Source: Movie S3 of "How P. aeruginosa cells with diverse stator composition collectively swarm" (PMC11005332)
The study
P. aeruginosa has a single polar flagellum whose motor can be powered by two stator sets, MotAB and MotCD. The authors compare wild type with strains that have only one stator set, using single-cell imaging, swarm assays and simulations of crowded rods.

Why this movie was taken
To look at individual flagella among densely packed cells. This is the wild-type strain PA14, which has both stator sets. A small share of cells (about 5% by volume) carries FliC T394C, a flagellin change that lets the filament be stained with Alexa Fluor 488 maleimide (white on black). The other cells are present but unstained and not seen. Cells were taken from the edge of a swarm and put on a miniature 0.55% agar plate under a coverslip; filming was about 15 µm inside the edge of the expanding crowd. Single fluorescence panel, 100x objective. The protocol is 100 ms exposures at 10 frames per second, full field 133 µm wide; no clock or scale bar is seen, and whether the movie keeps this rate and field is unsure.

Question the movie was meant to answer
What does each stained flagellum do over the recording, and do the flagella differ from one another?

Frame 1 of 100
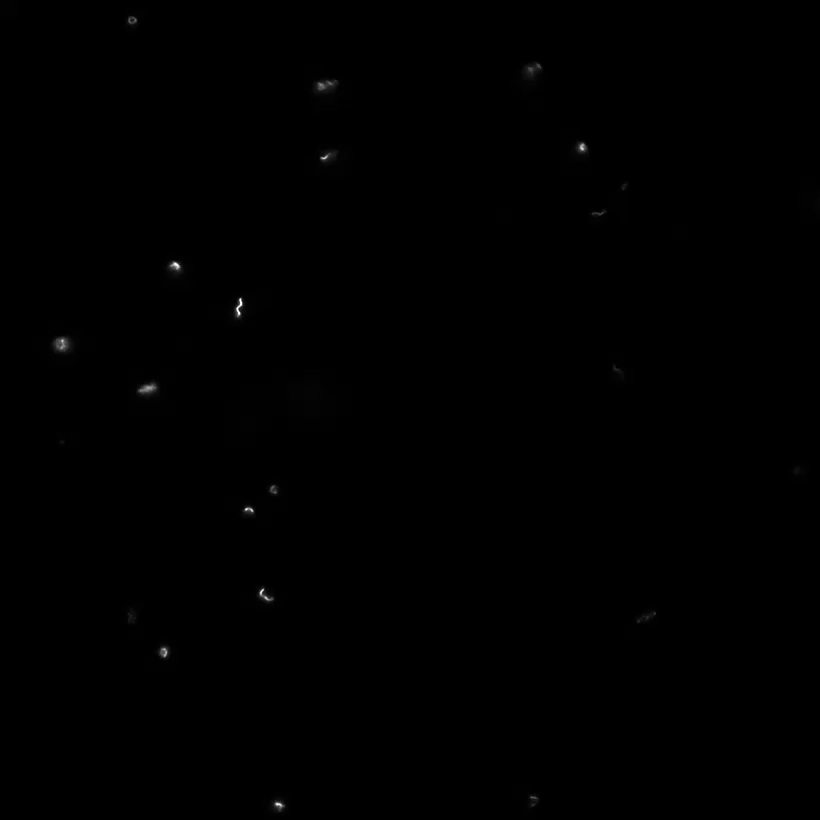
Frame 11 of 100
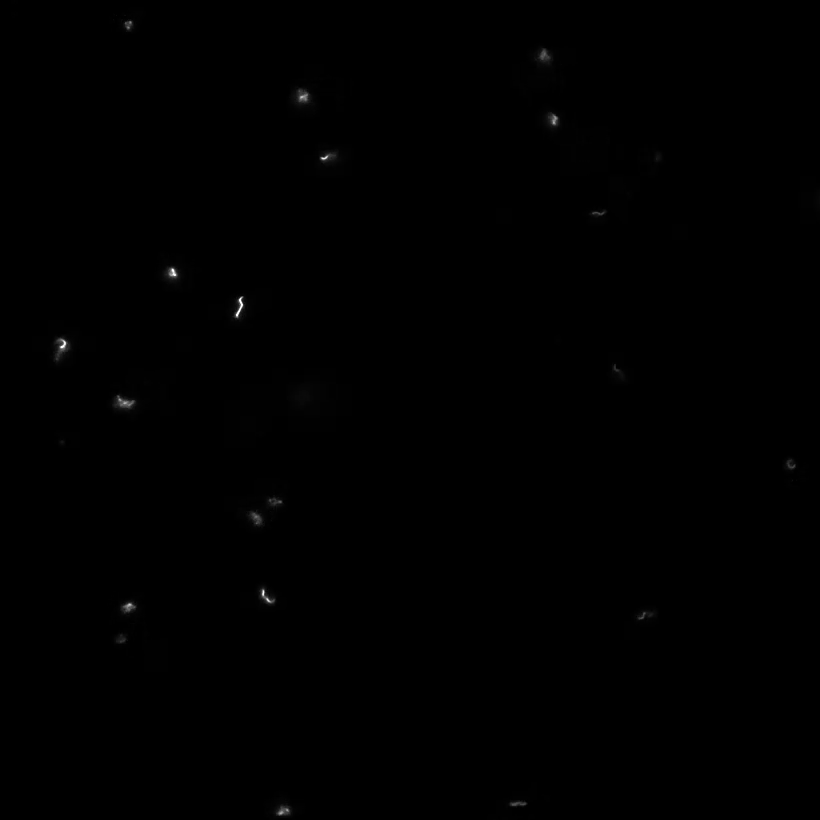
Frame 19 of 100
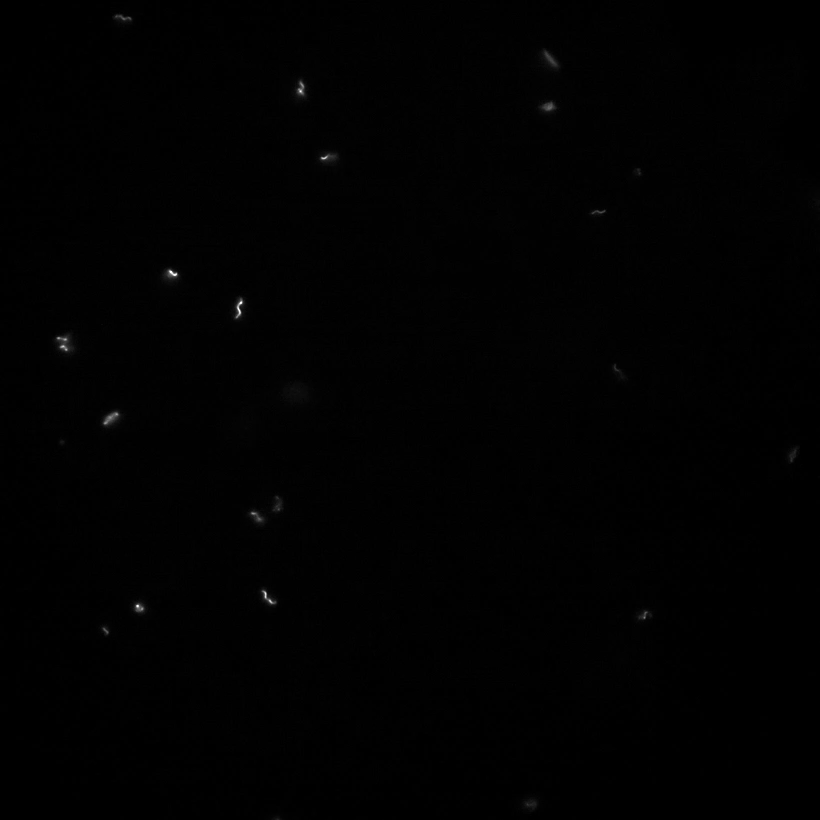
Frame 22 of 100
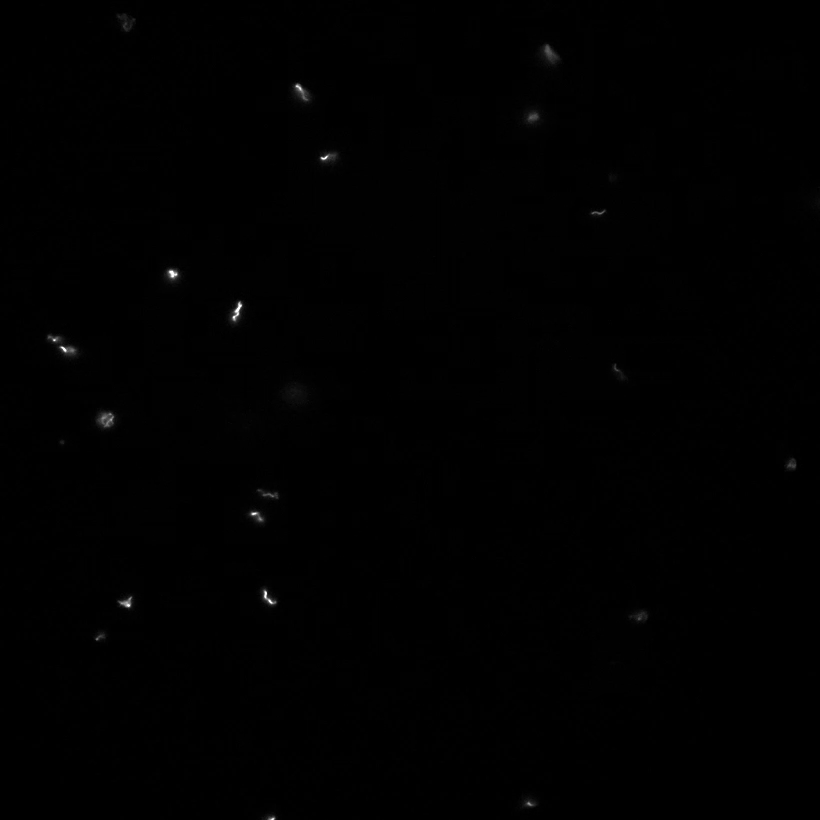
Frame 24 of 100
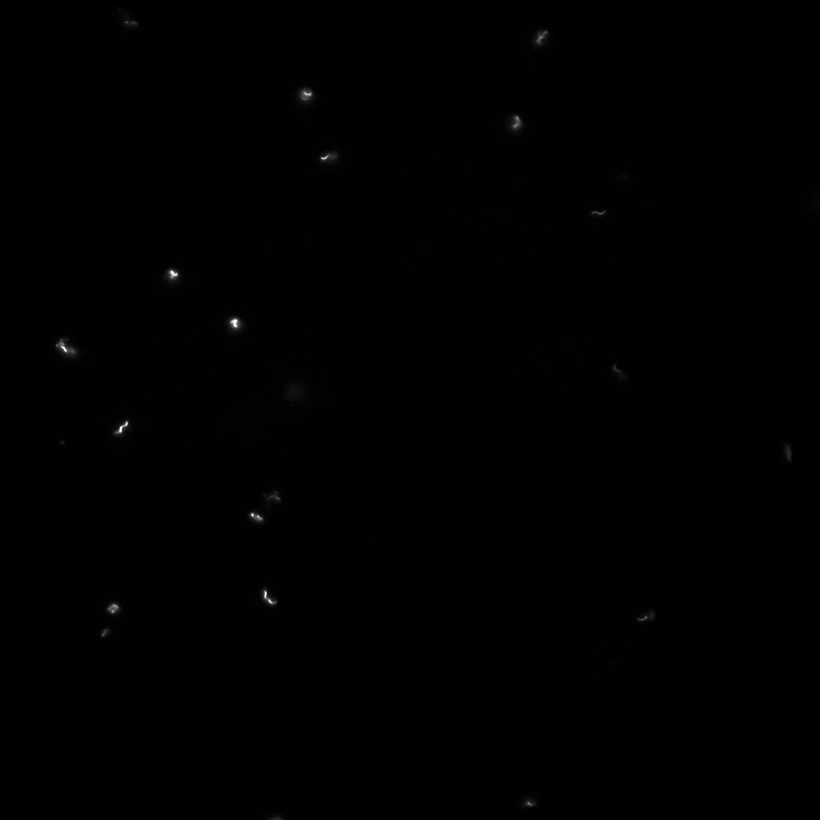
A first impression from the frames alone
Change of group looks one-way: travellers become held, but long-held cells that loosen do not become travellers. Seen: the uppermost right filament drifts about 6 µm in the first 4 s, then keeps its place to the end. The main upper-right traveller settles within about 2–3 µm from about frame 79. The dim lower filament keeps one spot within about 0.5 µm from about frame 77. The lower-left bright filament makes its large move before frame 34, then only creeps. In contrast, filaments held for seconds (middle of the group, just above it, upper arc, bottom of the group) refold, swing or blur but do not leave by more than about 2 µm. The filament below the left-edge pair is the exception and stays intermittent. Inference: held places may act as traps on this time scale, or motility may be running down through local jamming, oxygen loss under the coverslip, or light damage to labelled motors. The notes treat the two groups as freely exchanging.

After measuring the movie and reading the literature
One-way stopping of swarm cells not supported
In a ten-second film of crowded Pseudomonas, several cells that had stopped set off again (6 of the 18 tracked), and stops outnumber restarts too slightly to show that the cells are being trapped one way.

The tests that would settle this claim (more wild-type fields, shuttered light, longer film) cannot be run on the posted movies, and those that can be run do not support it.

The first reader saw travelling cells become held, while held cells that loosened did not become travellers. I tracked 18 stained filaments through 100 frames, at the protocol's nominal scale and rate.

Several described movements are real. The uppermost right filament drifts 5.1 µm and then stays put; the dim lower filament ends within 0.42 µm; 8 of 9 filaments held for the first 3 s stray at most 2.5 µm later.

The generalisation fails on counting. Of 18 cells, 8 enter a hold and 6 leave one; four do both in the same hold. The lower-left bright filament, cited as settling before frame 34, holds from frame 37 to 63, then moves 5.7 µm and holds again. The dim lower filament was held for about 4 s before moving 4.5 µm to its final place. The dim third upper-right filament also restarts. The admitted exception, below the left pair, is one of several.

Holds are entered 13 times and left 10 times. All five threshold sets lean toward entry, none significantly (cell-level p 0.13-0.69), and dropping both filaments of the hard-to-follow pair gives 7 and 6. Cells held at the start that leave, against cells held at the end that came from elsewhere, are 0/9 and 4/12 in one window and 1/9 and 2/12 in another. Travelling windows fall from 7 to 2, and late-fast cells were faster earlier. A moderate bias or mild run-down could hide here, but mean displacement does not fall significantly (1.62 to 1.33 µm per second, p=0.80; 11 of 18 cells rise).

The companion strains show no significant one-way change either. MotCD-only cells (S1) stop and restart with no fall in speed. In MotAB-only cells (S2), 12 of 14 slow, so the test can detect run-down. The Methods report such a fall for that strain under an open shutter and blame accumulated light. Light is thus a documented concern, not a demonstrated cause here.

My reading, for this field only, is that cells differ persistently in mobility and that a mobile minority stops and goes reversibly. That cells stop and restart is seen; why they are held is untested. The nearest known work has P. aeruginosa pausing and escaping in soft agar, and E. coli jams and escapes in swarms. Little is left as new.

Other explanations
1. Mild run-down of motility from continuous light (about 17% as a real contributor in this WT movie). For: travelling windows 7 to 2; late-fast cells were faster earlier; a significant fall in S2; the authors report such a fall for ΔmotCD under an open shutter. Against: WT fall not significant (p=0.80), 11 of 18 cells rise, S1 shows none.
2. True trapping, with entry more frequent than escape (about 8%). For: a small excess of entries in every WT threshold set, 0/9 vs 4/12 in one window. Against: no test reaches p<0.1, the 30-frame window gives 1/9 vs 2/12, and 6 of 18 cells leave a hold.
3. Oxygen loss (about 3%). Cells were sealed about 3 h before filming (Methods), so a sharp change within 10 s is not expected; not tested.
4. Tracking, drift or bleaching artefact for the individual moves (<5%). Median common displacement is at most about 0.2 µm/s in WT; parked filaments do not fade steadily together, though one loses about 30% and brightness and background fluctuate. Identity in the lower-left pair at f6-10 and f27-28 rests on brightness and is the weakest link; dropping both cells leaves 7 enter, 6 leave.

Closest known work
PMC13188907 (nearest; opened, passages): P. aeruginosa in soft agar pauses with the body confined while the filament swings, then escapes and runs. Same: hold, swing, restart. Differs: inside dilute agar pores, not a dense crowd.
PMC11005332 (source; opened): intermittency in crowds and light-linked loss of displacement in ΔmotCD; no two-way transition counts.
PMC7326100 (opened, passages): ΔcheY E. coli in swarms jam and escape by reversal, about every 2.5 s; peritrichous species.
PMC12205082 (opened, passages): P. putida in agar gel, power-law dwell times with escape; gel, polar tuft.
PMC4598630 (abstract only): cells in swarms move by Lévy walk.
Left as new: only entry and exit counts for one WT field, which show no significant asymmetry.

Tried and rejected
Needed tests and outcome: (a) entry vs exit counts at five thresholds and on reversed time: no significant asymmetry; (b) the same by cell, with ambiguous tracks removed: none significant, p 0.13-1.0; (c) held at start vs held at end, four windows: none significant; (d) half-movie speed with common drift removed: no WT fall, S2 falls, so the test can find one. Not possible: more WT fields, lower or broken illumination, longer film, view of neighbours. Automatic linking alone broke the upper-right and lower-left tracks. S2 may be at 1 fps, so it is compared per frame only. Two-state windows of one cell are not independent.

